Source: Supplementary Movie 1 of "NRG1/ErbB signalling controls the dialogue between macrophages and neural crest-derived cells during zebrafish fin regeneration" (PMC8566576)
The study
The authors cut off the caudal fin fold of anaesthetised zebrafish larvae at 3 days post fertilization and study the cell types present while it regrows, including neural crest-derived cells and mesenchymal cells.

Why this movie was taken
To follow these two cell types live in the regenerating fin fold. The larva is Tg(foxd3:eGFP/rcn3:Gal4/UAS:mCherry), with no drug or morpholino mentioned. Green (eGFP) reports foxd3-positive neural crest-derived cells; red (mCherry) reports rcn3-positive mesenchymal cells. Cells with both signals would look yellow. It is one small cropped panel of maximum projections of confocal stacks (40x oil objective). Stacks are stated to be taken every 15 min from 6 h post-amputation, but a related figure legend says 24 h, and it is unclear whether each of the 183 frames is a separate time point. No clock is visible in the first or last frame. The white bar is a scale bar; its length is not confirmed for the movie (8 µm in the related figure).

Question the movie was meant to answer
How do the green and red cells behave over time, and how are they placed relative to each other?

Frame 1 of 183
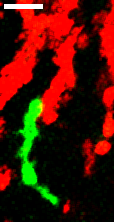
The larval caudal fin fold is two thin epidermal sheets enclosing a narrow matrix-filled space, where branched mesenchymal cells lie along collagenous fibres (actinotrichia) that they help to build and maintain. After amputation, epidermis closes the wound. In other work, some mesenchymal cells migrate toward the injury within the first hour, while cell division rises over a broad area rather than only at the stump (PMC3527495). Neural crest derivatives share this tissue; foxd3 marks early crest and persists in some lineages, notably glia along nerves. The experiment asks whether such cells travel with, contact or become rcn3-positive mesenchyme.

The two populations are largely separate here. The rcn3 reporter fills broad, branching mesenchymal processes running roughly parallel, plus rounded pieces that may be cell bodies, processes cut by the crop or fragments. A single slender foxd3-positive strand lies in a gap between them, with two swellings joined by a narrower neck, fine side projections and a thin process at one end. That form suits a migrating or probing crest cell, or glia on a nerve, and it could be two cells end to end. Its blunt end abuts a mesenchymal process, and the signals coincide only along that border. This suggests close apposition rather than one cell expressing both reporters, although a projection cannot distinguish touching from overlap in depth.

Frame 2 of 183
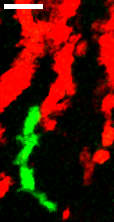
The two cell types keep their places and change mainly at their edges. Mesenchyme and foxd3-positive strand shift together by nearly the same amount, so this is tissue or specimen movement rather than migration of either cell type.

Within that shared shift, the mesenchymal process beside the strand remodels its end: its rounded tip is now a knob joined by a thinner, fainter neck, and a side branch stands out behind it. Probably the process is partly retracting or thinning there, though a small tilt in depth could look similar. The foxd3-positive strand stays continuous but is slimmer through its middle, with fine projections on its flanks, including one newly visible at the base of the lower swelling. Such projections are probably actin-based protrusions sampling matrix and neighbours.

The strand's blunt end still lies against the mesenchyme, but the band of shared signal has shrunk. That favours two apposed cells over one cell expressing both reporters.

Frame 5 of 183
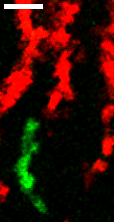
Neither population clearly migrates over this interval; both continue to shift together with the tissue. Both reporters also fade frame by frame in mesenchyme and foxd3-positive strand alike. Two unrelated cell types are unlikely to lose different fluorescent proteins in step, so this is probably focal drift or bleaching rather than reporter shutdown.

That changes how the contact reads. The mesenchymal process loses its knob and side branch gradually, and a dark gap now separates it from the strand's blunt end, with no shared signal left. The two cells may be parting, but faint processes could still bridge the gap below detection. The retraction I suggested earlier is therefore less certain, since thin parts disappear first as signal falls.

The strand keeps its bent course and brightest lower swelling, while its upper part and the link to its tail dim most. Its cell or cells therefore hold position without visibly gaining rcn3 reporter, which still favours separate identities.

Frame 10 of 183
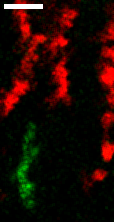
The foxd3-positive strand shortens from its tail while its other end drifts with the surrounding mesenchyme. The thin tail first looks more evenly joined to the lower swelling, then swings inward and is drawn up beneath it, most noticeably at the last step. Because mesenchyme shifts slightly the opposite way, tissue drift alone does not explain this. It is probably local process retraction, perhaps by actomyosin contraction, although a tail turning in depth would also look shorter. The strand's body does not migrate along the fin.

The nearby mesenchymal processes narrow and dim, and the forked end facing the strand loses its bright branch. Mesenchyme across the gap stays bright, so I should correct my earlier inference: uniform bleaching is unlikely to explain the fading alone, although saturation could hide some loss. Local tilt or movement in depth fits better, and real thinning remains possible.

The gap between the two cell types persists, and no dual-reporter cell appears.

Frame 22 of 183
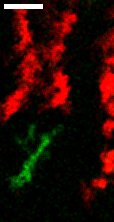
The foxd3-positive strand is reorganising its axis, which fits a motile, probing cell better than glia fixed along a nerve. A short side projection on its flank lengthens early into a diagonal arm, while the original upper arm thins to a faint, forked remnant. The lower end meanwhile draws up and swings the other way, so trunk and new arm become one straight, slender process. Mesenchyme shifts only slightly, so tissue drift cannot explain this. Probably actin-driven extension stabilises one branch while the older arm and rear retract. This looks like one branching cell, but the faint remnant could belong to a second.

The new arm points toward the end of the neighbouring mesenchymal process. It approaches without visible contact or shared signal, and one approach does not establish attraction.

The mesenchymal processes keep their arrangement, and their rcn3 signal dims, then recovers late. That recovery argues against permanent bleaching or loss of the processes, and makes my earlier thinning less likely than a change in depth or focus.

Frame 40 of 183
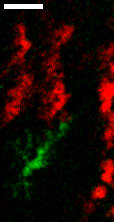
The foxd3-positive cell has closed the gap to the neighbouring mesenchyme. Its arm reaches a faint lobe at the end of that process early and then keeps its place, with the tip swelling into a small bulb. The mesenchyme also drifts toward it, so extension and tissue movement probably both contribute. Slight signal mixing occurs only where they meet, which supports apposition, though contact in depth is unproven.

Behind the arm, the broad lower foot withdraws into fine branches while the body becomes shorter and thicker. This opposes the mesenchymal drift, so it probably reflects contraction and redistribution of cytoplasm toward the body. The side branches persist and ramify, so my "remnant" of an old arm was probably a surviving protrusion of this cell.

A small, rounded mCherry-positive body appears beside the lower foot, moves away quickly, briefly trails a tail, then slows and dwindles as it drifts to the edge of the crop, so its loss may simply be exit from view. It could be a mesenchymal fragment or debris carried by a phagocyte; the carrier, if any, is unlabelled. The dimming and partial recovery of both reporters again suggests focus changes.

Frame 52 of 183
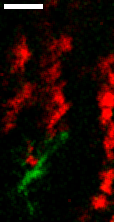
The foxd3-positive cell keeps its hold beside the mesenchyme while probing beyond it. Its arm first sends a thin filament past the mesenchymal end into the gap, leaving the bulb I called a tip as a swelling along the arm. The filament persists for several frames, then withdraws without reaching the far mesenchyme, as expected of a protrusion that probably never formed a stable adhesion. The flank branches become fainter and fewer late, though one remains traceable, so the cell looks more spindle-shaped; a focus change could hide the finest ones. The cell body shifts mostly with the mesenchyme, so net migration is small.

Late on, a compact mCherry-positive body appears against the cell's flank, after faint mixed signal on a side branch there. It enlarges and a smaller piece becomes distinct above it. Its sudden arrival, separate from the mesenchymal processes, suggests a mesenchymal fragment or cargo of an unlabelled phagocyte. It may or may not be the earlier body. The signals stay mostly side by side, so neither uptake nor conversion is shown.

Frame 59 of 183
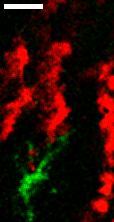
The foxd3-positive cell keeps its arm against the mesenchymal end while its body bends behind it. Cytoplasm shifts toward the lower flank, turning the straight spindle into an elbow, and the tail becomes more continuous with the body. Because the neighbouring mesenchyme barely moves, this is probably cortical contraction and redistribution around a held contact. A faint filament again extends beyond the arm's swelling.

The compact mCherry-positive body shrinks to small pieces aligned with a persisting flank branch. It weakens while mesenchymal signal is steady or rising, so focus alone is a poor explanation. It may be breaking up, moving in depth or being digested by a phagocyte; uptake by the foxd3-positive cell remains possible but unshown.

The mesenchymal processes keep their layout. Their abrupt final brightening, with thin links appearing between them, probably reflects better focus revealing existing connections rather than sudden growth. Contact remains without clear dual-reporter conversion.

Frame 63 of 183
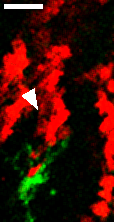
The mCherry-positive material beside the foxd3-positive cell is building up again, which weakens my suggestion that it was breaking up or being digested. The piece nearest the body grows over successive frames into a bright wedge in the angle between body and arm, while the upper piece flickers on the flank branch. By the end a faint mCherry trail runs from the upper piece toward the nearby mesenchymal end, so these may be parts of a thin mesenchymal process reaching the cell rather than loose fragments. Mesenchyme brightens over the same steps, so a shift in depth could contribute. The wedge's edges remain mostly distinct, which favours close apposition, but uptake is not excluded.

The foxd3-positive arm dims and partly splits into parallel strands, yet its tip stays against the mesenchyme. The body briefly compacts, then its lower foot spreads again, probably through cycles of contraction and protrusion without net migration.

The authors' arrowhead, pointing toward this region, appears as the wedge forms, but its target is ambiguous.

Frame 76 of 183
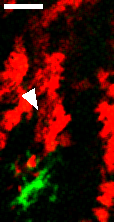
The mCherry-positive material beside the foxd3-positive cell redistributes instead of simply accumulating. The wedge first fills out between body and arm, then shrinks quickly as several pieces appear along the flank facing away from the contacted mesenchyme, including a curved strip that briefly hugs the body. Finally the wedge is almost gone and one rounded piece brightens among the flank branches. This scatter weakens my idea of a single mesenchymal process reaching the cell. Fragments, perhaps moved by an unlabelled phagocyte or by the cell's own branches, fit better, although pieces shifting in depth could look similar. Mixed signal at some edges makes uptake possible, but most pieces remain separate from the eGFP.

The foxd3-positive body straightens again in line with its arm. Mixed signal marks the arm's contact with the mesenchymal end for much of the interval, then the arm's far part fades, so contact may be loosening. Across the body, an isolated eGFP spot spreads into a small branched structure, probably part of a thin protrusion. The mesenchymal processes mostly keep their layout.

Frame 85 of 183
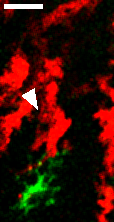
The neighbouring mesenchyme now appears to reach toward the foxd3-positive cell with a thin process. The rounded mCherry-positive piece among the flank branches stays put, then shrinks and dims. As it does, a fine strand becomes clear from the mesenchymal end through the piece's position and beyond. This revives the mesenchymal-process explanation I had weakened: at least that piece was probably a swelling on a filopodium-like extension, although a fragment drawn along it is possible. A separate rounded body appears on the cell's other side early and similar specks lie beneath its body over the next few frames, as if a loose fragment were passing, and a small piece stays against the lower foot, so not all the material belongs to one process. Mixed signal is confined to small spots where eGFP-positive branches meet the strand or that piece, favouring contact or overlap in depth over conversion.

The foxd3-positive cell loses much of its continuous arm and becomes more star-shaped, with fine branches on several sides. Faint eGFP persists beside the mesenchymal end, so the contact may survive through thin processes; I cannot call it lost. Its body stays in place, consistent with local actin remodelling rather than migration.

The main mesenchymal process gradually narrows between its upper lobe and middle, from thinning or a shift in depth.

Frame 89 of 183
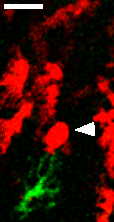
The mesenchymal cell contacted by the foxd3-positive cell is rounding up, probably in preparation for division. Over successive frames its elongated body becomes a teardrop and then a smooth, bright ovoid. Its upper end pulls away from the process above, while its lower tip shortens to a stub. Before mitosis, adherent cells commonly round up as cortical actomyosin tension and internal pressure rise and adhesions loosen. No division is visible yet, and rounding before death remains possible, though the cell is not blebbing or breaking up. The authors' arrowhead now points at it.

The narrowing I noted earlier was therefore probably the start of this retraction, and what I called one process may be at least two cells. The thin strand toward the foxd3-positive cell breaks into faint spots early, consistent with withdrawal during rounding.

The foxd3-positive cell stays in place, and two slender branches become clearer, reaching the rounded cell's base. Contact thus appears to persist. A small mCherry spot now overlaps its body, but uptake is unproven.

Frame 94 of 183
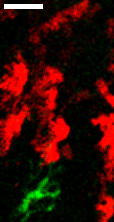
The contacted mesenchymal cell divides, confirming that its rounding was mitotic and ruling out the death I left open. The smooth ovoid first elongates, as expected in anaphase, and one frame later two rounded daughters of similar size lie separated by a dark gap, each marked by an authors' arrowhead. Both keep rcn3 reporter, as expected when cytoplasm is shared. They then re-spread quickly: the upper daughter grows a pointed tip and later a faint strand, the lower one a ragged flank, and their edges meet again. This probably reflects relaxing cortical tension and renewed adhesion after mitosis. A faint mCherry lobe beside the mother's base stays through the division, so it probably belongs to another mesenchymal cell or process.

The division axis runs roughly along the foxd3-positive cell's arm, but also within about 10° of the mesenchymal cell's own earlier long axis, so the lower daughter inherits the contact. Fine eGFP branches, also marked by an arrowhead, reach its base through division, then dim and thin while the cell body stays put, so contact may be loosening. Contact before division is compatible with a local signal to the mesenchyme, but one division cannot show that contact triggered or oriented it. Neither daughter clearly gains eGFP.

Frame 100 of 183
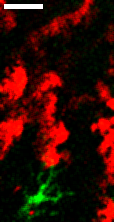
The foxd3-positive cell renews its hold on the lower daughter after division. The faint branches beneath that daughter gain eGFP signal over the first few frames, and one then joins the arm to form a continuous process from the cell body to the daughter's base, where it stays. My suggestion that contact was loosening therefore looks wrong. Cytoplasm gathers at the branch point and a flank branch sends out a thin extension, probably actin-driven, without net migration beyond a small shared tissue drift.

The daughters remain side by side and take on a more mesenchymal form. The lower one draws in its ragged flank, while faint rcn3 signal toward the process above suggests thin spreading processes. The faint lobe that already flanked the dividing cell becomes joined to the lower daughter in projection, by contact or overlap. Mixed signal in the lower daughter rises to roughly twice that in mesenchyme away from the foxd3-positive cell, and is strongest near its base; this fits an overlapping branch at a contact better than conversion.

A small mCherry-positive body appears midway at the foxd3-positive cell's lower foot and stays. It could be an adherent or engulfed mesenchymal fragment; its depth is unresolved.

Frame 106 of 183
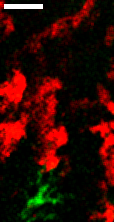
The foxd3-positive cell keeps touching the lower daughter but exchanges the branch that does so. The continuous process I described fades over the first few steps, while a neighbouring branch becomes the clearer link to the daughter's base. By the end this branch has a faint gap near the arm, so its continuity with the cell body is inferred. Such turnover suggests short-lived adhesions being replaced, rather than one fixed junction. The flank extension lengthens until midway and then withdraws, again with the body in place.

The daughters stay together and drift slightly with the tissue. The faint mCherry lobe beside the lower daughter separates from it again and lengthens into a thin strand toward the foxd3-positive cell. Because this lobe was there before the division, it is probably a process of another mesenchymal cell rather than a protrusion of the daughter. The process above the daughters becomes fainter and more diffuse at the last step, which could be a depth change.

The mCherry-positive body at the lower foot persists, then nearly disappears late. Neither digestion nor movement in depth can be established. Mixed signal in the lower daughter peaks early and then falls, as a branch lying across it would produce, so neither daughter clearly gains eGFP.

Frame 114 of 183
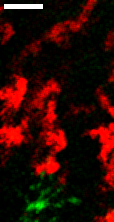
The foxd3-positive cell shifts its protrusive activity from the daughter's base to its flank. The flank extension I described as withdrawing grows out again early, straight and continuous. Late on, its end swells into a bulb while the shaft behind it fades, probably as cytoplasm gathers at the tip while the shaft thins, though a tilt in depth could also break the line.

Meanwhile the branch to the lower daughter breaks into faint spots, and the arm becomes several fine parallel strands. A weak eGFP spot remains at the daughter's base, so contact is reduced or carried by processes too thin to follow. Mixed signal that briefly reached up between the daughters does not last. The body stays in place.

The lower daughter widens sideways into a second lobe but remains joined to its sister by a narrow neck, consistent with continued re-spreading. The adjacent mesenchymal cell loses its trailing lower process and briefly pushes out a blunt knob toward the daughters, so remodelling is not confined to cells touching the foxd3-positive cell. Neither daughter clearly gains eGFP.

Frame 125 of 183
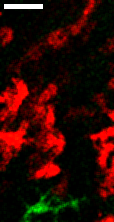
The foxd3-positive cell commits its protrusive activity to the flank while its visible hold on the lower daughter lapses. The flank extension becomes continuous over the first few steps and stays so, its swollen end sprouting fine filaments that probably explore the matrix by actin-driven growth. The shaft regains eGFP without the bulb being lost, so the thinning I described earlier was probably dimming or a depth change. The lower foot also fills out into a continuous process, while the body holds its place.

Mixed signal appears briefly at the lower daughter's base, then the beaded eGFP branch beneath it fades, leaving a short arm that stops short of the daughter. Meanwhile the faint mCherry process beside the daughter broadens toward the space between this arm and the flank extension. Contact may therefore be passing to that process, although its owner and depth are uncertain.

The daughters remain linked by only a thin, faint edge. The upper one gradually gains a faint bridge to the mesenchyme on its other side, probably as spreading cells rejoin their neighbours.

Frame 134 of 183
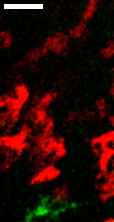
The foxd3-positive cell brings its protrusions back toward the faint mCherry process beside the lower daughter. Early on its short arm and a fine branch from the flank extension flank the base of that process. Later the branches curve together into a nearly closed loop just beneath it, with slight mixed signal at the border. This strengthens the idea that contact has passed to this process, although the loop could be branches crossing at different depths. The flank extension's terminal filaments become scarce and its bulb ends up nearly detached from the fading shaft, so "commits" to the flank was too strong. The body only drifts with the tissue.

The lower daughter tapers into a smooth, slanted spindle, probably settling into an elongated mesenchymal form, and its faint link to its sister weakens. The upper daughter's bridge to its neighbour comes and goes, so stable rejoining is not supported. In the process above them, rcn3 signal concentrates centrally as its outer edge dims, from cytoplasmic redistribution or a shift in depth. Neither daughter clearly gains eGFP.

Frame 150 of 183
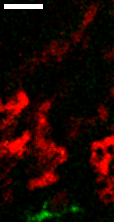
The foxd3-positive cell simplifies its protrusions, replacing the loop with one long flank extension and a short arm. The loop holds for the first few steps, then its upper branches disappear while the shaft straightens and rejoins the bulb, so the near-detachment I described was not a lasting break. Probably unstable branches retract while the shaft persists. As the loop opens, a compact mCherry-positive body sits between the short arm and the lower daughter for about five frames, then is gone; it could be another fragment, and uptake is not shown. The faint mCherry process still sits in the angle between arm and shaft, but dims without stable mixed signal, so a lasting contact there is less secure. The cell drifts slightly with the tissue, leaving its lower foot at the crop edge.

The lower daughter briefly shortens, then spreads back into a slanted form and rejoins its sister by a broader link; the separation I inferred was temporary. Above them, rcn3 signal gathers into a compact lump, then disperses as the process reconnects diffusely with the upper daughter. No division follows, so local contraction or a depth shift fits better. An adjacent mesenchymal cell gains a faint, beaded trailing strand midway, which later breaks up. Neither daughter clearly gains eGFP.

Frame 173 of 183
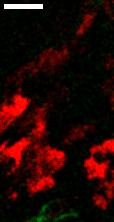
The foxd3-positive cell remodels its protrusions again, so the single persistent shaft I described was not a settled state. The flank extension keeps its bulb at first, then becomes beaded and faint midway. By the end it is a smooth, curved process without a bulb, while the short arm has lengthened into a slender arc. Probably cytoplasm leaves the bulb as branches retract and regrow, though a depth change could add to the dimming. The two branches again flank the faint mCherry process, which dims further with little mixed signal, so contact remains possible but unproven. The body only drifts with the tissue, toward the crop edge.

The mesenchymal cell beside the daughters broadens early and puts out a trailing prong that largely persists, consistent with local spreading. The process above the daughters narrows at its junction with the upper daughter, so their reconnection was temporary. The daughters stay linked by diffuse signal, without another division or clear eGFP gain.

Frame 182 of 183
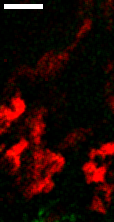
The foxd3-positive cell loses visible continuity in both branches. The slender arc of the arm and the curved flank extension break into separate eGFP spots within the first few frames. The arc reappears briefly as a thin thread late on, so it has thinned to near the limit of detection rather than being cleanly severed; by the end only weak patches remain near the arm's base and along the former extension. Cytoplasm is probably draining from thinning, retracting processes. rcn3 signal in the daughters does not fall in step, so general dimming is an unlikely cause, but eGFP bleaching or movement of this cell in depth could contribute. Its body is now largely beyond the crop, so its fate cannot be judged. The smooth process I described last was another transient state.

The daughters remain beside each other. Their shared border fills with diffuse rcn3 signal, and the lower one ends more broadly joined to its sister, consistent with continued spreading, although overlap in depth could look similar. The faint mCherry process still lies between the eGFP remnants without stable mixed signal. Contact is therefore unproven here, and neither daughter has visibly acquired foxd3 reporter.

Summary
The larval fin fold regrows as mesenchymal cells remodel, divide and spread between two epidermal sheets, alongside neural crest-derived cells. Here, one foxd3-positive cell, probably a single branching cell, explored the space beside rcn3-positive mesenchyme. It began as a slender strand abutting a process (frame 1), was separated from it by a visible gap by frame 5, then redirected an arm by frame 22 and regained apposition from about frame 25. It became star-shaped by frame 85, mostly extending and withdrawing protrusions in place while the tissue drifted. The contacted mesenchymal cell rounded up over frames 86–89 and split into two between frames 90 and 91; its daughters re-spread beside each other. Fine eGFP branches stayed at the lower daughter's base through division, turned over, and lost clear contact by about frame 125. Later branches flanked a faint mCherry process, which had lain beside the dividing cell since before division, then faded as the body reached the crop edge (frames 173–182). The timing is uncertain. At the stated 15 min per frame, division came about 22 h into imaging after an hour or more of rounding. Two companion movies with the same stated interval carry clocks that advance 5 min per frame; at that rate it came after about 7.5 h, with roughly 20–25 min of rounding.

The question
The movie answers this partly. The two cell types lie next to each other as distinct populations. The foxd3-positive cell repeatedly remodels its protrusions with little net migration, while mesenchymal cells change shape, reach out and, in one case, divide. In a companion control movie, other foxd3-positive cells also change between slender and star-shaped forms while staying roughly in place. Apposition is seen at frame 1, for much of frames 25–85, and at frames 85–106, with a visible gap from frame 5 to about frame 24. Mixed signal stays mainly at borders and small spots; it rises briefly in the lower daughter (frames 96–106) and returns to baseline by about frame 114, as an overlapping branch would produce. No cell clearly converts from one reporter to the other. Frames 90–91 show division of the mesenchymal cell beside the foxd3-positive branches. Maximum projections cannot prove membrane contact, and one pair without a control cannot show that contact triggers division.

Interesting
1. Contact persists through mitosis while individual branches are exchanged (frames 89–106). Short-lived adhesions could carry a local signal to the dividing cell. Apposition is fairly certain, signalling speculative. Membrane reporters with full z-stacks, division rates in contacted and uncontacted cells, and ablation of foxd3-positive cells would test it.

2. mCherry-positive pieces gather, scatter and disappear around the foxd3-positive cell (frames 50–88, 97–106, 136–140). At least one lay along a thin strand from the mesenchyme. They could be filopodial swellings, shed fragments or phagocytosed cargo. The pieces are clear; their origin and uptake are not. Label macrophages, mesenchymal membranes and lysosomes, and image in three dimensions.

3. The division axis runs roughly along the foxd3-positive arm (frames 89–94), but also within about 10° of the mesenchymal cell's own earlier long axis. Spherical rounding does not erase such axes in other cells (PMC7521479), so cell shape or matrix could orient the spindle without the neighbour. Confidence in neighbour guidance is low. Measure axes across many divisions, with spindle and actinotrichia labels and with the arm severed by laser.

